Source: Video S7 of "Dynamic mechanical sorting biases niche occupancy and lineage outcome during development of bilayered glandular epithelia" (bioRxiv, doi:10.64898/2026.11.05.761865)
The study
The authors culture embryonic mouse mammary, salivary, lacrimal and prostate explants, and matched organoids, and use live imaging and perturbations to ask how the outer (basal) and inner (luminal) epithelial compartments are organised during branching.

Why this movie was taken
It is a high-magnification view for following individual cells in untreated salivary gland explants, cultured with their own mesenchyme. Magenta is NLS-mKate2, a nuclear marker; green is Hes1-emGFP, a Notch activity reporter used to mark luminal commitment. There are two panels side by side, both with the same clock; they carry no labels, and the text does not say whether they are two regions or two explants. Yellow arrows, where present, mark cells the authors chose to follow. Confocal optical sections, one image every 5 min; the clock (read as hours:minutes) runs from 00:00 to 05:55. Scale bar 25 µm. The explant age at time zero is not stated for this movie.

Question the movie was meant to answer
How do individual cells behave over time relative to the outer and inner compartments of the epithelium?

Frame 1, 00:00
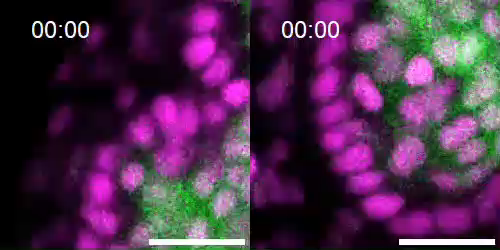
This is the edge of a branching salivary bud, where an outer sheet of basal cells encloses a mass of inner cells destined to form the luminal compartment, all surrounded by mesenchyme. Basal cells normally anchor to the basement membrane through integrins, while inner cells hold mainly to one another through cadherins. Notch receptors, activated by ligands on neighbouring cells, induce Hes1, so Hes1-emGFP reports a bias toward luminal fate, though with a lag for making and clearing the protein. In other salivary bud studies, outer cells can drop inward to divide and their daughters can return to the surface. The movie therefore asks whether cells stay in their compartment or cross, and whether Hes1 level goes with that choice.

At the start the two compartments are already distinct. NLS-mKate2 nuclei form a closely packed outer row with little Hes1 signal, and Hes1 is strong but uneven among the deeper cells. The boundary is not absolute: in both panels a few low-Hes1 nuclei sit just inside the row, and in the first panel nuclei crowd several deep at a bend. These could be cells moving in or out, or resident inner cells with low Notch activity; one frame cannot say. The sparse, dim nuclei outside are probably mesenchymal.

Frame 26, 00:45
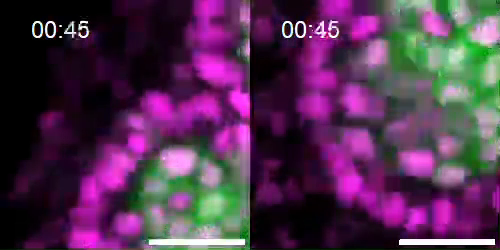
The epithelial cells are rearranging quickly, yet the two compartments persist and, in the first panel, separate more cleanly. There the cells crowded at the bend spread into a thinner outer row by about 00:30, while Hes1-high cells below form a rounded group with a dark gap between. A drawn-out shape that spans this boundary at 00:20 resolves at 00:25 into two nuclei, a low-Hes1 one that stays with the row and a Hes1-positive one that rounds up at the top of the inner group, so it was not one cell squeezing through. Beside it, two nuclei with intermediate Hes1, about twice the basal level relative to NLS-mKate2 and half the inner level, lie in line with the outer row by about 00:30, so the row is not uniformly Hes1-low. The sharpening probably reflects cells sorting rather than switching Notch activity, although tissue drifting through the optical section could contribute.

In the second panel, an inner cell beside the Hes1-high region probably enters mitosis. Its compact nucleus gives way at 00:25 to a round, dim domain about 12 µm across, in which NLS-mKate2 falls by about 40% while emGFP hardly changes, as expected when the nuclear envelope breaks down. The domain lasts to about 00:40; no daughters are visible yet. In the outer row a large low-Hes1 nucleus bulges inward at 00:10, and low-Hes1 nuclei still lie just inside the row at 00:45, so position and Hes1 level do not match exactly.

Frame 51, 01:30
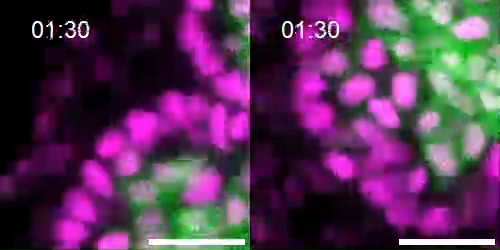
The basal layer keeps its identity while its cells keep reshuffling. In the first panel, low-Hes1 cells crowd inward at the bend around 01:05, nearly reaching the Hes1-high group, then largely resolve into a single arched row by 01:30. The thinning I described earlier was therefore one phase of a fluctuating boundary, not steady sorting. On the flank of the same row, compact nuclei give way from about 01:00 to 01:10 to a broad, dim domain that is replaced by nuclei at 01:15–01:20; a basal cell may be dividing there, or the row may have left focus. One low-Hes1 nucleus sits inside the inner group already at the start of this interval, and a second comes in from its flank from 01:05, so that group is not purely Hes1-high; I cannot trace where either came from.

In the second panel, the inner cell that seemed to be in mitosis may have left daughters. Its dim domain is still recognisable at 00:55, and two small nuclei lie about 8 µm apart in the same area by 01:05, still inside the compartment. Closer to the row, a low-Hes1 nucleus lengthens toward the interior at 01:00–01:05, then becomes shorter and broader without leaving this zone. Its cell is probably being squeezed between neighbours, though two overlapping nuclei are possible. By 01:30 several low-Hes1 cells occupy this border zone. They could be recent arrivals from the basal layer or inner cells with little Notch activity; clearing blur also makes them easier to see.

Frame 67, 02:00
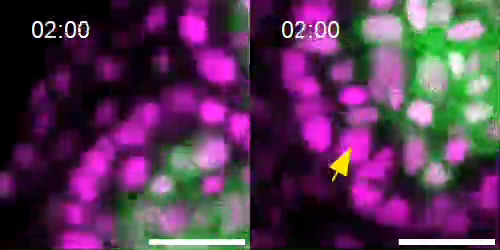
In the second panel, a low-Hes1 basal cell, marked by the authors' arrow from 01:45, begins to shift out of line with its neighbours. Its nucleus starts near the outer edge, moves inward by only a few micrometres and looks elongated along the inward direction by 02:00. It has not reached the Hes1-high region and shows no clear reporter gain. Its cell may be loosening its hold on the basement membrane or being squeezed by neighbours; neither adhesion nor force is visible here.

Crossing is still uncertain elsewhere. In the first panel, a low-Hes1 nucleus separates from the inner face of the basal row from about 01:50 and lies beside the Hes1-high group at 02:00, consistent with inward movement or entry into focus. The embedded low-Hes1 nucleus narrows to a rod by 01:40–01:45, then becomes rounder and dimmer by 01:55–02:00. Crowding probably squeezed it: an NLS reporter normally disperses when the nuclear envelope breaks down, so a bright rod need not be a metaphase plate. The later dimming is gradual, so it could be a loss of focus as well as an early sign of division.

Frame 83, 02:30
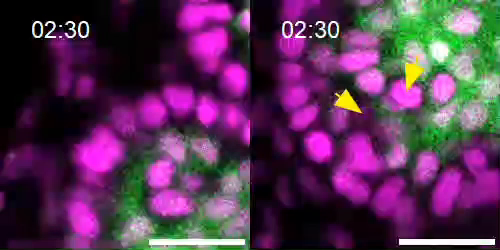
In the second panel, the marked low-Hes1 basal cell appears to have entered mitosis after shifting inward. Its compact nucleus is replaced at 02:05 by a larger, dim domain roughly 10 µm across, which persists through 02:20 between the outer row and the Hes1-high cells. This is what a rounded cell looks like when its nuclear envelope breaks down and NLS-mKate2 spills into the cytoplasm. Mitotic preparation therefore explains the shift better than the passive squeezing I suggested at 02:00; weaker matrix attachment may contribute.

From 02:25 one arrow points to a dim spot in this border zone and a second, about 12 µm away, to a low-Hes1 nucleus among Hes1-high cells that is faint at first and bright by 02:30. They may mark daughters, but sisters usually reimport an NLS reporter together, so the bright one could be a neighbouring, unrelated cell. Cytokinesis is not visible.

In the first panel, two low-Hes1 nuclei, 5–7 µm apart, come into view from 02:10 where the embedded nucleus had dimmed, beneath an intact basal arch. They could be its daughters or neighbours entering focus; either way, residence inside the Hes1-high group does not require high Hes1.

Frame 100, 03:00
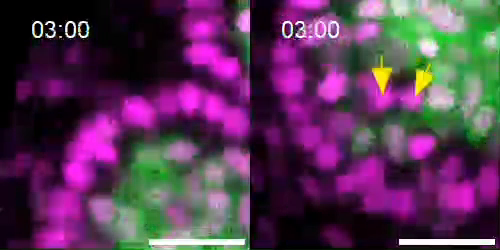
In the second panel, the marked basal cell's division has probably left two low-Hes1 daughters inside the outer row. A small nucleus brightens at the first arrow from 02:35, as expected if NLS-mKate2 is being reimported, and lies against the second marked nucleus by 02:40. The pair then dims and separates to about 8 µm apart by 03:00, beside the Hes1-high region. Their pairing makes sisterhood likelier than I judged at 02:30, but their unequal early brightness and the late blur still leave room for a mix-up. Neither has returned to the basal row or clearly gained Hes1, so if they are daughters, inward position precedes any reporter rise; emGFP lag could contribute.

In the first panel, a low-Hes1 cell within the inner group probably also enters mitosis: its bright nucleus gives way at 02:40 to a broad, dim domain about 9 µm wide lasting until about 02:50. Daughters are not resolved. This comes too soon for a cell born around 02:10 to divide again, so the two nuclei that appeared then were probably neighbours rather than fresh daughters. The basal arch above stays continuous, so the compartment persists while inner cells turn over.

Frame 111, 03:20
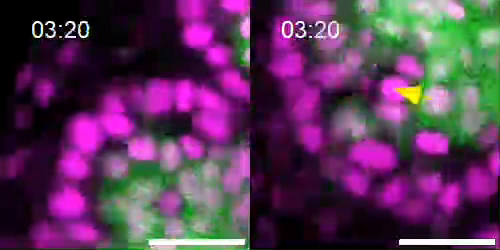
In the second panel, the two marked cells, probably daughters, part company but neither returns to the basal row in this plane. The one nearer the Hes1-high region brightens and widens from about 5 to 7–8 µm by 03:10, as expected if an early-G1 nucleus is reimporting NLS-mKate2 and expanding, though better focus would look similar. It stays low in Hes1 beside a Hes1-high neighbour, about an hour after the apparent mitosis. Its partner shrinks and fades by 03:15, and only one arrow remains at 03:20; it probably left the optical section, so its fate is open.

A second basal cell may be starting the same sequence: its large, round nucleus stands inward of the row by 03:15, then broadens parallel to the surface to about 11 µm. It could be preparing to divide, but this is not yet mitosis.

In the first panel, a low-Hes1 nucleus brightens inside the inner group by 03:05, about 6 µm from where the dim mitotic domain lay; it could be a daughter reimporting NLS-mKate2, though a neighbour entering focus would look the same. Nuclei with intermediate Hes1 appear at the rim of the inner group from 03:10, origin unknown, beneath a still-continuous basal arch.

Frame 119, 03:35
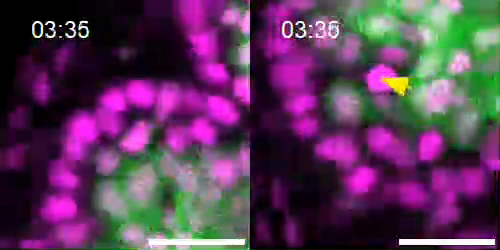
In the second panel, the marked low-Hes1 cell stays inside the basal row with no clear reporter gain, about 75 minutes after its probable mitosis. Its bright, rounded nucleus moves about 4 µm away from the Hes1-high region, but a low-Hes1 neighbour shifts similarly, so the tissue may be carrying it rather than the cell migrating back. A nucleus just beneath it fades by 03:35, probably by leaving focus.

The second candidate basal cell shows no rounded, dispersed NLS-mKate2 domain. Its broad nucleus instead becomes oblique and uneven by 03:35, so two overlapping nuclei now compete with my suggestion of a cell preparing to divide.

In the first panel, a cell with moderate Hes1 stands within the basal arch from 03:25, at roughly one and a half times its neighbours' reporter level, and Hes1-positive cytoplasm bridges the dark gap beneath it to the inner group. It could be an inner cell reaching out to the basement membrane or a basal cell with some Notch activity; its arrival is not seen. Intermediate-Hes1 cells at the inner rim also come up against the arch, and one nucleus tapers toward it. They could be pushing toward the basal layer or being packed against it; none is seen to enter. The low-Hes1 nucleus deeper in the group narrows and fades, without visible daughters.

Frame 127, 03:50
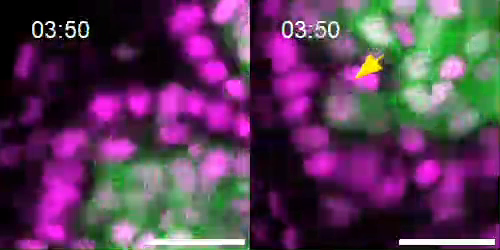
In the second panel, the marked low-Hes1 cell is now moving back toward the basal layer. Its nucleus travels 4–5 µm outward between 03:35 and 03:50, while nearby Hes1-high nuclei shift only about 1–2.5 µm. This weakens my suggestion at 03:35 that tissue was carrying it, although some shared movement remains. The nucleus broadens along its path by 03:45 and then tapers outward, as expected if the cell squeezes between neighbours, perhaps by regaining a basal attachment. It has not joined the row, and a Hes1-positive cell still lies close by. It remains low in Hes1, so inward residence after its probable division has not brought a visible reporter gain.

The second candidate resolves into a compact nucleus, favouring overlap over mitosis. Nearby, a bright basal nucleus gives way at 03:45 to a broad, dim domain, possibly a dividing cell, though blur could mimic this.

In the first panel, the tapered intermediate-Hes1 nucleus turns parallel to the arch rather than entering it, and part of the dark gap reopens.

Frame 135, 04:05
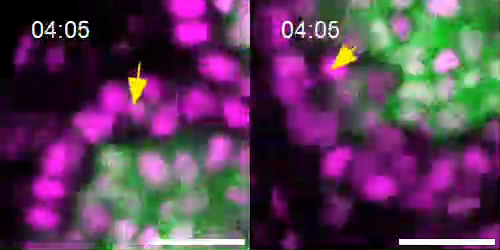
In the first panel, a cell from the inner rim appears to complete a move into the basal layer. Its nucleus travels about 8 µm outward, from just above the Hes1-high group at 03:50 to beneath a basal nucleus at 04:00, then into line between basal neighbours at 04:05. Its reporter, intermediate while it sat at the rim, reads close to basal level by the time it arrives, though less scattered signal from the inner cells would have the same effect. I judged at 03:50 that it was not entering the arch; turning sideways was probably a step in wedging in. Renewed matrix attachment could drive this.

A newly marked cell seems to be doing the same nearby. From 04:00 the arrow points at the inner face of the arch, about 9 µm beneath the outer surface, and by 04:05 a small nucleus there carries more than twice the reporter level of its basal neighbours. That suggests a Hes1-positive cell pushing up between basal cells rather than a basal cell dividing. The basal nucleus that stood there becomes uneven at 03:55 and gives way to dim signal, so it may be making room or leaving focus.

In the second panel, the marked cell travels another 7–8 µm, mostly outward. It stays low in Hes1 and still lies one cell inside the row. The dim domain beside the row persists from 03:45 through 04:05, about 10 µm across and slightly inward of its starting place, so a basal cell is probably in mitosis there.

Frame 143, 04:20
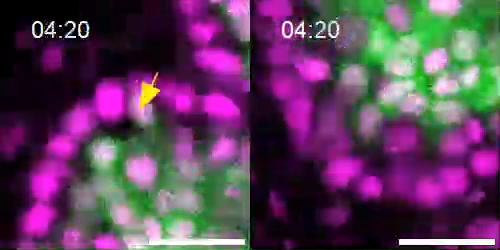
In the second panel, the marked low-Hes1 cell comes up against the inner side of a basal neighbour about two hours after its probable mitosis, but its re-entry into the basal row is not shown. Its nucleus touches the neighbour's at 04:15, still about 14 µm beneath the outer surface, and shrinks as if leaving the section. The bright low-Hes1 nucleus seen at 04:20 is more probably the neighbour, which has been moving inward steadily since 04:05, although the two nearly merge and a swap is possible. The marked cell's stay inside never brought a visible Hes1 gain. Along the border, the dim domain of the probable mitosis disappears at 04:10 without clear daughters, and another round, dim domain about 9 µm wide appears beside the Hes1-high cells by 04:15.

In the first panel, the marked cell becomes plainly Hes1-positive while wedged among basal cells. It is shallowest at 04:10–04:15, about 6–7 µm beneath the outer surface, then drops back about 3 µm by 04:20 as Hes1 signal bridges the dark gap beneath it. Its reporter level relative to NLS-mKate2 nearly doubles over these ten minutes, which is short for new Notch-driven emGFP, so an already positive cell is probably coming fully into focus, or reporter made earlier is maturing. The cell that moved in from the rim beside it keeps its place between basal neighbours through 04:20 and now reads near basal Hes1 level.

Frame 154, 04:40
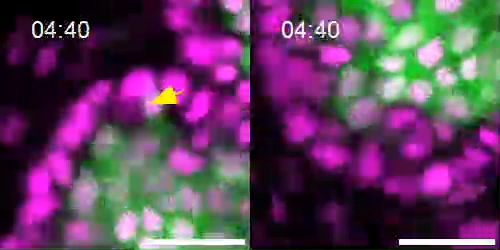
In the first panel, basal cells close over the marked Hes1-positive cell, leaving it just beneath their row. From 04:25 low-Hes1 nuclei occupy the outer face beside it. By 04:40 a basal neighbour has moved about 8 µm along and outward to cover its outer side, while the marked cell shifts only 2–3 µm, stays about 10 µm beneath the surface and remains connected by Hes1 signal to the interior. It is probably losing its brief place in the row through its neighbours' movement more than its own, although focus change could contribute. Its persistent reporter makes a one-image artefact unlikely.

Deeper in that panel, a compact nucleus gives way at 04:25 to a broad, dim domain about 10 µm wide that is still present at 04:40, consistent with mitosis inside the inner group. No daughters are resolved.

In the second panel, the low-Hes1 nucleus that probably belongs to the basal neighbour keeps moving inward, from about 11 to 18 µm beneath the outer surface, until it lies against Hes1-high cells. It gains no clear reporter, so a basal cell seems to have left the row without dividing in view. Along the border, the round domain develops a brighter core by 04:25–04:30 and is replaced at 04:35 by two low-Hes1 nuclei. Division is possible, but so is a neighbour entering focus.

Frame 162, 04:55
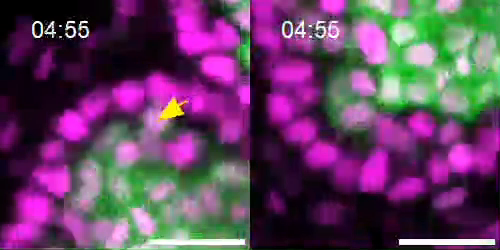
In the first panel, the marked Hes1-positive cell has now left the basal layer and is joining the inner group. Its nucleus moves about 4 µm, roughly half of it a gain in depth, while low-Hes1 nuclei draw together above it into a nearly continuous arch. By 04:55 it touches the cells at the top of the Hes1-positive mass. At 04:40 I credited mainly its neighbours; its own displacement now matters too. It is probably losing basement-membrane contact while keeping cadherin-based contacts with inner cells. The cell was already reporter-positive at the row, unlike the marked cell in the second panel, which stayed low in Hes1 and moved back toward the row. That fits Notch activity biasing cells to remain inside, but two cells cannot establish it. Below it, the dim mitotic domain lasts to 04:45, and a nucleus brightens at its edge by 04:50–04:55 that could be a daughter inside the inner group.

In the second panel, the low-Hes1 nucleus that had moved in from the row remains beside the Hes1-high cells at 04:45 and is then lost. A low-Hes1 cell at the border may have divided: a broad domain with brighter ends at 04:45 gives way to two nuclei about 8 µm apart by 04:50, lying along the border. It includes the upper of the two nuclei I noted at 04:40, and a newborn cell would not divide again within minutes, so at most one of these pairs can be sisters. Overlapping neighbours could explain both.

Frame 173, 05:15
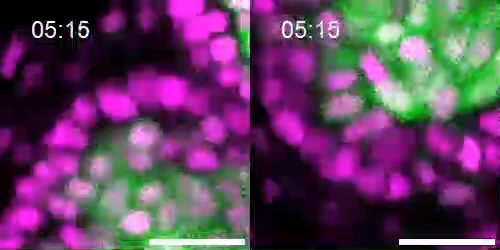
In the first panel, the marked Hes1-positive cell completes its move from the basal row into the top of the inner group. Its nucleus travels about 5 µm farther inward, changes from drawn-out to round by 05:05, and stays Hes1-positive, while low-Hes1 basal nuclei remain as a continuous arch above it. Rounding probably means the cell is no longer squeezed between basal neighbours or stretched by a basal contact. Its clearer signal could reflect focus, so I would not infer fresh Notch activation. Low-Hes1 cells still lie beside it, so the inner rim remains mixed.

In the second panel, another basal cell probably enters mitosis. A bright tapered nucleus in the row gives way by 05:00 to a dim domain, about 10 µm wide by 05:05, that shifts 4–5 µm inward by 05:15. This repeats the 02:05 sequence, with rounding carrying the cell inward; no daughters are visible. The pair I suggested at 04:55 becomes hard to separate, leaving that division unconfirmed.

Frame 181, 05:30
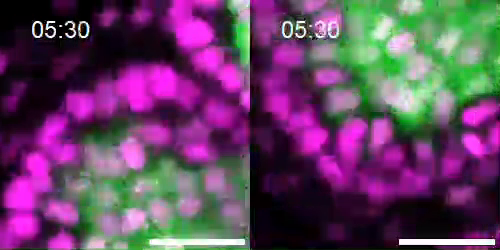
In the second panel, the probable mitosis in the border zone reaches its end without clear daughters. The dim domain shrinks by 05:20 and is gone by 05:30, when a small, faint nucleus lies in its place; this could be a daughter reimporting NLS-mKate2 or an exposed neighbour. Two brighter low-Hes1 nuclei stand about 8 µm apart nearby, but they seem to come from the oblique pair already present at 05:15, so they are poor candidates for sisters. By 05:25 they lengthen perpendicular to the basal row, probably squeezed as cells repack around the dividing one.

In the first panel, a Hes1-positive inner cell may be dividing, but the evidence is weak. Its compact nucleus broadens by 05:25 and looks like two pale patches by 05:30, yet NLS-mKate2 falls by only about a seventh, far less than in the clear dispersals seen before, so two nuclei overlapping or leaving focus explain it as well. The marked cell's nucleus fades from 05:20 as one just beneath brightens, so its longer stay inside can no longer be followed confidently. The basal arch stays continuous throughout.

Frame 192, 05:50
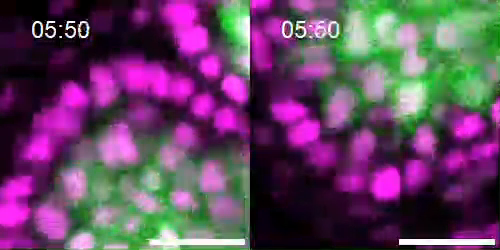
In the first panel, the Hes1-positive inner cell that might have been dividing leaves no clear answer. The pale area breaks up by 05:35 into smaller nuclei, two of them roughly 8–9 µm apart at 05:40, which could be daughters or two cells that were there all along. One then fades while the other brightens against the rod-shaped nucleus beside it, so that final touching pair is probably not the sisters. Above them the basal arch tightens into a cleaner row and the low-Hes1 cells beneath it thin out; some may have rejoined the row, but leaving the optical section is equally possible.

In the second panel, the small nucleus left where the border-zone domain had been keeps brightening to 05:40 and stays low in Hes1, as a daughter reimporting NLS-mKate2 would, though no sister can be matched to it. One of the oblique low-Hes1 nuclei gives way at 05:40 to a dim, round domain about 9 µm wide, largely gone by 05:45. That is brief for mitosis, so a focus change is a serious alternative. A low-Hes1 nucleus at the outer face of the row becomes very bright from 05:40 and persists; a dimmer nucleus already stood there, so it was probably in the row and came into focus. Hes1-high cells stay inside, so the boundary holds despite continued repacking.

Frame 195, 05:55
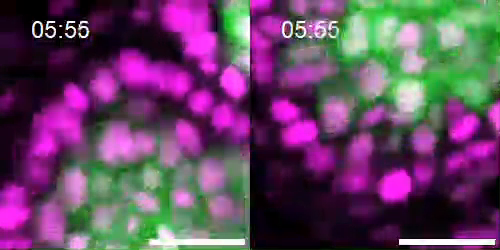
The two compartments remain distinct in this last interval while cells at their border continue to shift. In the first panel, the basal arch stays continuous over the Hes1-positive group, but nuclei on one flank again lie about two deep. A low-Hes1 nucleus at the inner rim lengthens obliquely toward the arch without joining it. The cleaner row I described at 05:50 was therefore another passing state. A second nucleus now stands beside the bright one atop the inner group; it could be a daughter reimporting NLS-mKate2 or a neighbour entering focus.

In the second panel, the bright low-Hes1 nucleus stays at the outer face and shifts about 2–3 µm along it, while a small low-Hes1 nucleus becomes clearer beside the Hes1-high cells.

Across the movie, the compartments persist despite probable divisions on both sides and apparent crossings. Retention through selective matrix and cell–cell adhesion is plausible, but adhesion was not imaged, and too few cells were followed securely to link Hes1 level to fate.

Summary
The salivary bud keeps two compartments while its cells move and divide. Basal cells, low in Hes1-emGFP, form the outer row; inner cells are mostly but unevenly Hes1-positive, and some cells at the border are intermediate. Both compartments are present at 00:00 and remain at 05:55, although the border repeatedly thickens and thins. In the second panel, a marked basal cell shifts inward from 01:45 and probably divides at 02:05–02:20. Two low-Hes1 nuclei, probably its daughters, then lie inside the row; one leaves view, and the other moves outward from 03:35 until it touches a basal neighbour at 04:15. That neighbour itself then appears to move inward, reaching the Hes1-high cells by 04:45. In the first panel, an unmarked cell from the inner rim enters the row at 04:05 and stays there at least to 04:20, whereas a marked Hes1-positive cell wedges up among basal cells at 04:00–04:15 and sinks back into the inner group by 05:15. Probable mitoses also occur among inner cells, at 00:25, 02:40 and 04:25. In other tissues and salivary studies, integrin–matrix attachment holds outer cells and cadherins hold inner ones; such selective adhesion probably restores the boundary here, but was not imaged.

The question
The movie answers partly. Individual cells are not fixed in place: they move inward, sometimes around division, and outward, while the compartments persist. The best evidence is the second panel from 01:45 to 04:15, a basal cell that goes in and comes back toward the row, and the first panel from 04:00 to 05:15, a Hes1-positive cell that comes up into the row and goes back in beneath a closing basal arch (04:55). The authors' companion movie of mammary organoids labels its followed cells Out-In-Out and In-Out-In, which matches these two paths. That the low-Hes1 cell headed back to the row and the Hes1-positive cell back inside fits Notch-biased retention. However, the marked cell's final reinsertion is not seen at 04:20, lineage links are insecure in single optical sections, and a few cells cannot establish a rule.

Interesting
1. Residence inside does not promptly raise Hes1. The marked low-Hes1 cell stayed at well under half the reporter level of inner neighbours for about two hours after its probable mitosis, and the basal neighbour that moved inward at 04:20–04:45 also stayed low. They may have lacked sustained ligand contact, or reporter lag may hide a response; in gut, Hes1-emGFP protein outlasts Notch activity in descendant cells [PMC3185035], so the reporter follows past as well as present signalling. Confidence is moderate. Volumetric tracking with a faster-turnover Notch reporter and a membrane marker would test this.

2. Neighbours may help expel a Hes1-positive cell. At 04:25–04:40, low-Hes1 basal cells covered its outer face before its own larger inward movement. This could be active closure, or gap filling after a brief basal contact fails. Confidence is low to moderate. Imaging basement membrane, integrin and myosin, then locally inhibiting myosin in neighbours, could separate these.

3. Mitotic rounding may open an inward route, but it is not the only one. Dispersed NLS-mKate2 accompanied inward displacement at 02:05, 03:45–04:05 and 05:00–05:15, whereas the basal cell moving inward at 04:20–04:45 kept a compact nucleus. Rounding could carry cells inward, or prior detachment could. Confidence is moderate for mitosis, low for cause. A cell-cycle reporter with matrix labelling, plus brief mitotic blockade, would test whether crossings need division.

